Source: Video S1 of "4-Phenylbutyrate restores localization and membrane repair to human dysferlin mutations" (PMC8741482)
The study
The authors test how human patient missense mutations in dysferlin (DYSF), a muscle membrane protein, affect its localization and function, and whether small molecules alter this. One functional test is a laser-wounding assay on cultured myotubes.

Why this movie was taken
It belongs to the set-up of that assay. GREG cells are a DYSF-deficient mouse myoblast line from A/J mice, differentiated into myotubes; here they are untransfected, with no drug treatment mentioned. Green is FM1-43, a normally membrane-impermeant dye in the bath (PBS with 1 mM calcium and glucose), used to report dye uptake after wounding. Single panel, confocal, 488 nm scanning, room temperature. Imaging starts before a 405 nm laser irradiates a region of plasma membrane for 5-10 s. The white arrow probably marks the wound site, as arrowheads do in the paper's figures. Frames are about 1.1 s apart, for about 3 min; no clock or scale bar.

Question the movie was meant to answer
Does FM1-43 signal inside a DYSF-deficient myotube change after a laser wound, and if so where, when and for how long?

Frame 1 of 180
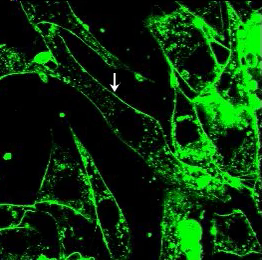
The cell to be tested is a long GREG myotube, a multinucleated fibre precursor made by myoblast fusion and lacking dysferlin, with other myotubes and unfused cells around it. Its plasma membrane is the barrier under test. FM1-43 glows weakly in water and strongly once inserted in lipid, and its charged head keeps it from crossing an intact bilayer. It therefore lines the cell surface and enters only slowly, by endocytosis. A hole would let it reach the extensive internal membranes, while calcium from the bath would rush in and normally trigger repair. From other work, dysferlin, a calcium-binding C2-domain protein, is thought to help bring membrane or vesicles to the lesion. The laser will ask how much dye enters without it.

At present the myotube appears sealed: most of the interior stays dark, and FM1-43 traces a continuous thin membrane on the flank at the arrow. The opposite flank is fainter and patchy, especially beside the dark oval; this is probably weak labelling or a tilted membrane rather than a hole, since no haze lies beneath it. The scattered puncta inside are probably endosomes loaded before imaging, and the dark oval beyond the arrow is probably a nucleus. Several neighbours are filled to saturation, so they are probably already leaky or dying; their brightness cannot be attributed to this wound. The informative change would be new signal spreading inward from the marked membrane.

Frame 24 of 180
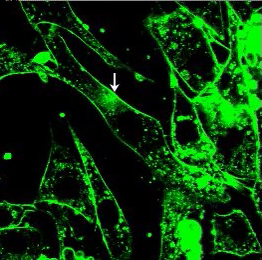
The myotube's membrane barrier has probably been breached at the arrow, and FM1-43 is loading onto membranes inside. The cytoplasm there stayed dark through about the first 9 s. A faint haze then appeared just beneath the membrane by about 13 s, and it has brightened and widened up to now (about 25 s), reaching inward and along the fibre. Growth from one point fits entry through a lesion; endocytosis would be slower and spread over the whole surface. The surface line still looks continuous, so the hole is probably too small to resolve or lies outside this optical plane.

The dye stays near its entry point probably because ER and other organelle membranes bind it as it arrives, whereas unbound dye would spread in seconds. The presumed nucleus remains dark, as expected for a compartment with little internal lipid. Signal is still rising, so there is no sign of sealing yet, although the laser's end is not marked.

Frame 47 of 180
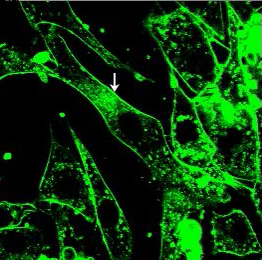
The wounded myotube is still taking up FM1-43 some 51 s in, so its lesion has probably not sealed. The stained zone now spans the fibre to the opposite membrane and reaches further along it, yet the cytoplasm near the arrow has not dimmed. Redistribution of dye already inside should have thinned that patch, so new dye is probably still arriving, though movement from other focal planes could contribute.

The front advances gradually, and the haze has become grainy, as expected if dye is handed through a dense ER and vesicle network that keeps binding it. The presumed nucleus shapes the spread: it stays dark with a sharper outline, while the cytoplasm squeezed along its flanks brightens and most dye moves the other way, into open cytoplasm.

The myotube keeps its outline without visible blebbing or collapse, so this is a local leak, not wholesale rupture. Slow sealing would fit missing dysferlin, but this movie alone has no repair-competent comparison.

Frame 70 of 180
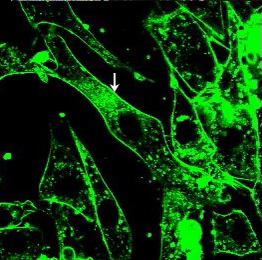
The wounded myotube is still accumulating FM1-43 at about 76 s, but its spread is now more gradual. Stained membranes extend further along the fibre away from the presumed nucleus, and grainy signal has strengthened along both nuclear flanks and somewhat beyond, leaving the nucleus as a sharper dark oval. The cytoplasm beneath the arrow stays about as bright as before. A wider stained zone without a dimmer source still favours continued entry through an unsealed lesion. Entry may have slowed, or the nearby membranes may be approaching saturation; sealing followed by redistribution of dye already inside is less likely but not excluded.

Neighbouring cells show no comparable rise, although they share the same bath, which argues against general endocytosis or a change in dye supply and ties the uptake to this wound. The myotube also keeps its shape, so its cortex and remaining membrane appear to withstand the leak so far.

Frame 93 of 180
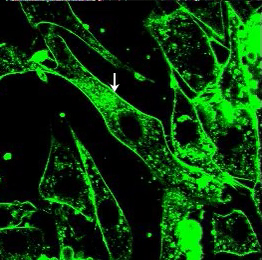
The wounded myotube is still gaining FM1-43 at about 101 s, but the gain now lies away from the wound. The cytoplasm beneath the arrow has been level since roughly 45 s, whereas signal summed over the whole fibre has risen by another 15% since 76 s, as fast as in the interval before. Grainy staining has strengthened around the presumed nucleus, especially on the side away from the wound, and has moved further along the fibre the other way. The stained rim around the dark oval fits perinuclear ER and nuclear envelope, continuous membranes along which the dye could move.

Moving dye that is already inside would not by itself raise the total, so a leak that keeps feeding the outward spread is the better explanation. The level patch at the wound is then probably membrane close to saturation, or signal close to the top of the display range, which could also hide some loss there. The neighbours remain essentially unchanged, and the myotube keeps its shape.

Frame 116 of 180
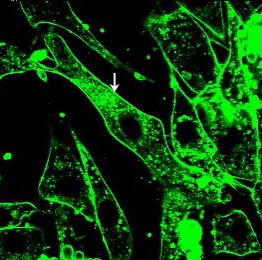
The wounded myotube keeps accumulating FM1-43 at about 126 s, with no slowing. Its total signal has risen by another 15% since 101 s, at least as fast as in the previous two intervals, although the cytoplasm beneath the arrow is no brighter. The gain comes from staining that advances both ways: into the narrow arm up to its tip, and beyond the presumed nucleus, where the perinuclear rim is now strong. Some spots there could be older endosomes moving into focus, but the haze between them is new.

A fibre that gains dye while its source region stays level is best explained by continued entry through an unsealed lesion, with dye passed outward from membranes that are nearly full. The gradient remains steep, as expected when binding slows the spread.

The presumed nucleus stays dark, but its outline has become about 15% smaller in area since 76 s, while nuclei in neighbouring cells have not changed. Ion and calcium entry may be condensing it, or stained membranes may be crowding over its edge; the movie cannot tell which.

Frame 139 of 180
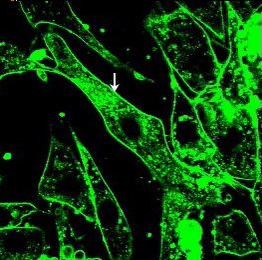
The wounded myotube is still filling with FM1-43 at about 152 s, and at nearly the same rate: its total signal is up by about 12% since 126 s. The patch beneath the arrow is slightly dimmer and grainier, so some dye is probably leaving it, but its small loss cannot supply the gain elsewhere. Staining has strengthened along the far side of the presumed nucleus, in the cytoplasm beyond it and throughout the narrow arm. A second dark oval now stands out in the arm; it is probably another nucleus, as expected in a fused fibre.

A shallower gradient with a rising total points to continued entry plus outward spread, rather than redistribution of a fixed load. Dye arriving from other focal planes, or loss hidden at the bright end of the display, could account for part of it. A few neighbours have also brightened a little since about 105 s, perhaps by endocytosis, but far less.

The presumed nucleus near the wound has shrunk further, to about three quarters of its area at 76 s. The fibre shows no blebbing or collapse.

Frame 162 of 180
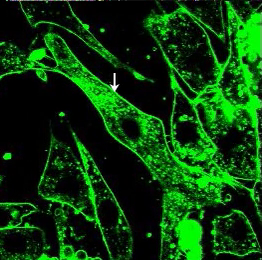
The wounded myotube is not at a steady state: at about 177 s its FM1-43 signal has risen by a further 10% since 152 s, close to the earlier pace. The cytoplasm beneath the arrow is as bright as before, so the gain again lies elsewhere. The tip of the narrow arm has brightened by about a third, leaving the second dark oval sharply outlined, and the cytoplasm beyond the first nucleus has filled more evenly between its spots.

No new burst is needed to explain this; a small, steady leak into a fibre with much unstained membrane left would do it. Late sealing now looks unlikely, because a closed fibre should stop gaining dye as its gradient flattens. The neighbours gain only slightly or not at all.

The presumed nucleus near the wound continues to shrink, to about 70% of its area at 76 s, inside a bright rim of probable perinuclear ER. The surrounding fibre stays as wide, so this is not a general contraction of the cell.

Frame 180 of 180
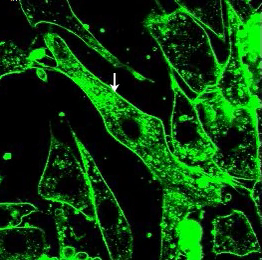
The wounded myotube is still taking up FM1-43 when the recording ends: over the last 20 s its total signal rose by another 6%, barely slower than before. The patch beneath the arrow is level, while the arm and the cytoplasm beyond the presumed nucleus are still brightening. That nucleus is dark and now about a third smaller than at 76 s.

Over the whole movie, dye entered this dysferlin-deficient fibre at the marked site, fastest in the first 10-15 s after the breach. From about 50 s the fibre gained dye at a nearly constant rate and doubled its signal by the end, even though the wound region had levelled. This suggests a lesion that stayed at least partly open for about 3 min. In other work, dysferlin-deficient human myotubes likewise had not resealed 280 s after wounding [PMC3274833], whereas dye entry into wild-type mouse fibres halted rapidly [PMC3362551]. The fibre ends without visible collapse, though the shrinking nucleus hints that it is not unharmed. Blaming the uptake on missing dysferlin would need the same wound in dysferlin-expressing myotubes.

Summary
An intact plasma membrane keeps FM1-43 outside a myotube. Once a lesion opens, dye enters and brightens as it binds ER, vesicles and other internal membranes. At the start, the tested dysferlin-deficient fibre had a largely dark interior with scattered puncta, probably endosomes. Haze appeared beneath the membrane at the arrow at about 12-13 s, brightened and widened through 25 s, and spanned the fibre by 51 s. Brightness near the wound levelled off by about 45 s, but the fibre as a whole did not: its signal kept rising at a nearly constant rate from about 50 s to the end, and doubled over that time, as stain moved into the narrow arm and past the presumed nucleus. This pattern suggests entry through a local breach, local saturation near it, and a continuing leak that feeds outward spread. The presumed nucleus stayed dark, as expected if it holds little internal lipid, but shrank by about a third in area after 76 s. The fibre did not visibly collapse. Neighbours showed no comparable filling, tying the uptake to this cell.

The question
Yes: FM1-43 signal inside this myotube increased, starting beneath the membrane at the arrow. Haze was absent in frame 1, established by frame 24 and across the fibre by frame 47. Frames 93 and 139 show spread along the fibre and around the presumed nucleus, and total signal was still rising at frame 180, about 197 s. So the increase lasted for the whole recording after the wound, with no plateau except at the wound itself. Continued entry is the likeliest cause, because redistribution alone would not double the total; dye moving in from other focal planes, or loss hidden in the brightest region, could contribute. Sustained uptake fits other work on dysferlin-deficient myotubes [PMC3274833]. Laser timing is unmarked, and one fibre without a dysferlin-expressing control cannot reveal dysferlin's contribution.

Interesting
1. The presumed nucleus near the wound loses about a third of its outlined area between frames 70 and 180, while nuclei in neighbouring cells stay constant. Calcium or ion entry may be condensing it; moderately sure it shrinks, unsure why, since stained membranes could crowd over its edge. A DNA dye and z-stacks, with and without bath calcium, would test this.

2. Stain fills the fibre's narrow arm to a blunt end by frames 139-180, outlining a second dark oval, probably another nucleus, while the adjoining cell stays comparatively dark. They are probably touching but not fused; moderately sure. A cytoplasmic tracer injected into the fibre, with z-stacks, would test continuity.

3. The flank opposite the wound, faint and broken in places in frame 1, strengthens level with the wound by frames 24-47 and beside the nucleus by frame 93. That order follows the internal stain, so dye might be reaching the inner leaflet or submembrane ER; low confidence, because some neighbours' outlines also sharpen and focus or ongoing surface loading could contribute. Mock-irradiated fibres with an independent membrane marker would separate these.

4. Membrane-bounded rings in cells away from the wound change shape and number between frames 47 and 180. They could be blebs or large vesicles in stressed cells, or structures crossing the focal plane; low confidence. Unwounded fields, z-stacks and a death marker such as annexin V would distinguish these.

